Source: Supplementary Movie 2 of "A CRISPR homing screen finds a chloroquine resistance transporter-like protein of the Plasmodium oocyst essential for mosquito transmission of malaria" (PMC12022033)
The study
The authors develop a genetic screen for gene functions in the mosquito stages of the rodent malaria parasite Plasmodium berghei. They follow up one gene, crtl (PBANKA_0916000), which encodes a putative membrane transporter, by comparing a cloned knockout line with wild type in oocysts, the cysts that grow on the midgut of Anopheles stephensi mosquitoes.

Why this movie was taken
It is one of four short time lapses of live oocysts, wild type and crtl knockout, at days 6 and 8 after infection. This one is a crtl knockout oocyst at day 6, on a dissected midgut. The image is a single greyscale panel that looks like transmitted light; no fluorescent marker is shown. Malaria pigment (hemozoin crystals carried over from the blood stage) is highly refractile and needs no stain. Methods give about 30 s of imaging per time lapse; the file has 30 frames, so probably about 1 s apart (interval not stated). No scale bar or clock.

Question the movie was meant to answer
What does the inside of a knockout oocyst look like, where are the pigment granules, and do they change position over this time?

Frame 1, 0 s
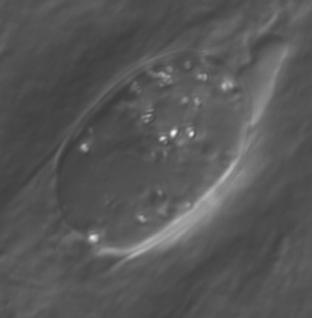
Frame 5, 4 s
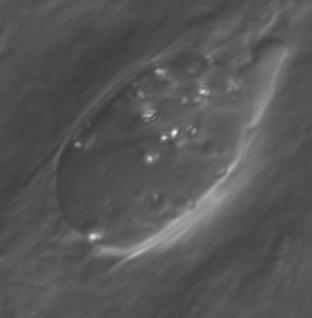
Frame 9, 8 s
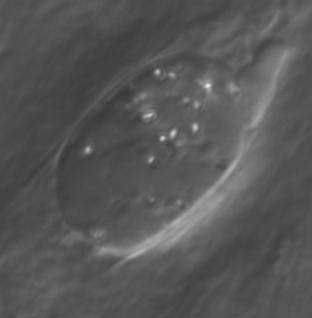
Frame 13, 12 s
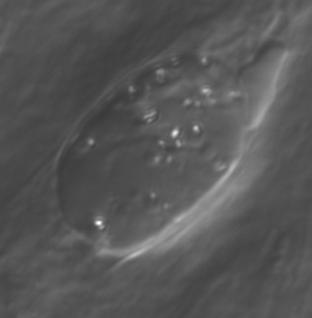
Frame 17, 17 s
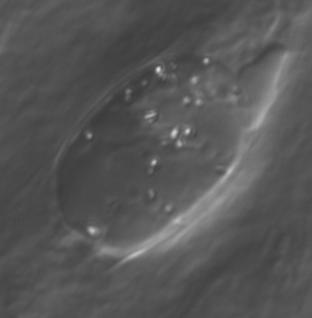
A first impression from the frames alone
A crystal counted as fixed may switch between two sites with dwells of about ten seconds. Seen: the crystal is sharp at an upper site at 0 s and from about 2 to 11 s. A dimmer body lies about one granule width lower at 1 s and from 12 to about 22 s, with an elongated excursion back toward the upper site at 16 s and no clear body at 17 s. From 23 to 30 s a sharp crystal is back at almost exactly the original site, while the bright neighbour does not shift. The notes treated this granule as part of a stable arrangement. Inference: free diffusion in a round cage should fill positions continuously. Two preferred places with long dwells suggest reversible docking, for example on a vacuole membrane, or a two-lobed compartment. The sharper look at one site would fit a docked crystal held in focus. Two crystals alternating in focus could look the same.

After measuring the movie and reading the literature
A pigment crystal seems to stick, loosen, re-stick
In one mutant malaria oocyst, one pigment crystal that looked fixed seems to leave its resting spot for a few frames at a time, move loosely just beside it, and then settle back within about a pixel of the same place.

What is missing comes first: no focal stack, membrane marker or fast imaging exists, so docking cannot be shown here. What can be shown is the behaviour of one crystal in one of four movies, over six switches.

Swollen digestive vacuoles in crtl knockout oocysts hold refractile pigment crystals that the paper calls Brownian. Beside the brightest fixed crystal sits a smaller one. Fitted relative to that neighbour, it lies 4.2-6.6 px below in 20 frames and 8.0-11.2 px below in 10, with an empty gap. A one-cluster random walk with the same memory rarely gives such a gap (p = 0.019) and never, in 1,000 runs, such a preference for two groups. The sites are never filled together. The neighbour hardly changes at the switches, so a focus jump is unlikely.

The places are not equivalent. In the upper one the crystal is sharp and steps 0.8 px per frame; in the lower it is dimmer and steps 2.3 px; a roaming crystal beside it steps 4.8 px. 'One pinned position and one loose state' describes this better than two docking sites. Visits lasted 1 to 10 frames, three of seven only one frame, and two are cut off by the movie, so a ten-second dwell is not established.

Several measurements cut the other way. A centroid that ignores fringe sign still moves 3.8 px on average but shows no empty gap. Amplitudes overlap, and at stricter thresholds 3-5 frames have neither site filled. The long stays differ by 1.1 px, more than the scatter within the upper site.

The best explanation, at about even odds, is reversible sticking to a surface in the vacuole: a free crystal in so small a space should explore it within one frame. The cause is untested. A lobed compartment, two crystals trading focus, and an anchored crystal tilting so that its bright fringe shifts (striped images, frames 18-21) all remain possible.

No clean repeat was found in the three other movies, but only three candidates were viewed closely. Nothing follows about the gene or other crystals.

The source separates stationary from moving granules but reports no switching. The nearest other paper scores blood-stage hemozoin as moving or not. What is new is one crystal that appears to change class and return; intermittent sticking itself is ordinary physics. Faster imaging with a focal stack and membrane marker would settle it.

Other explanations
1. Two-lobed or barrier-separated compartment without adhesion (about 17%). For: two position groups. Against: unequal scatter, tight in H and loose in L. Not excluded.
2. Two crystals alternating in focus (about 15%). For: crystals pass nearby; L is dim; 3-5 frames have neither site clearly filled at stricter thresholds. Against: never both filled at any threshold; observed failures 0, 3 and 5 of 30 at the three thresholds, against shifted-series means of 13.8, 12.7 and 11.9. The two series change slowly, so this weakens but does not exclude it.
3. One anchored crystal tilting or moving in depth, with oblique or DIC contrast shifting its bright fringe (about 14%). For: striped images in frames 18-21, a faint tail in H frames 1, 23, 24, no gap in the contrast centroid. Against: L in frames 2, 13 and 14 is a single displaced spot and the mean centroid still moves 3.8 px.
4. Stage or focus jump, or noise (about 4%). Against: neighbour steady at switches; AR(1) null.

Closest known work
PMC12022033 (source, opened): same movie, swollen vacuoles, Brownian pigment, stationary and moving granules; no switching.
PMC7368307 (nearest other paper, opened at motion passages): P. falciparum blood-stage hemozoin has a characteristic twirling motion lost on PV5 knockout, scored as moving or not over 30 s and attributed to crystal clumping. Same: hemozoin motion in a live vacuole. Differs: species, stage, and no single crystal followed between pinned and loose. What is left as new is that one crystal appears to change class and return.
PMC9431119 (opened at passages): PfCRT knock-down enlarges the digestive vacuole; no motion in those passages.
PMC3720957 (opened at passages): phospholipid monolayer around beta-hematin in vitro; no dynamics.
PMC10974218 (opened): no match for motion.
PMC11547776 (not opened; listing): theory of adsorption of confined diffusers. That intermittent sticking of a Brownian particle is a known kind rests on general physics, not on an opened experimental paper.

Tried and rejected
Focus or stage jump: rejected, neighbour steady. Slow drift in one broad cage: AR(1) null disfavours it (gap p = 0.019; BIC gain 0 of 1,000). Fringe-choice artefact: weakened, not rejected. A first pairwise two-site scan returned nothing even for this known case, so its negatives were discarded and replaced by the occupancy scan. WT day 6 at (88, 97), 4.4 px apart, is drift to a broader spot by eye. Knockout day 8 at (248, 72) dims for six frames and returns but stays near one place, like tumbling or defocus. A characteristic ten-second dwell: not supported.

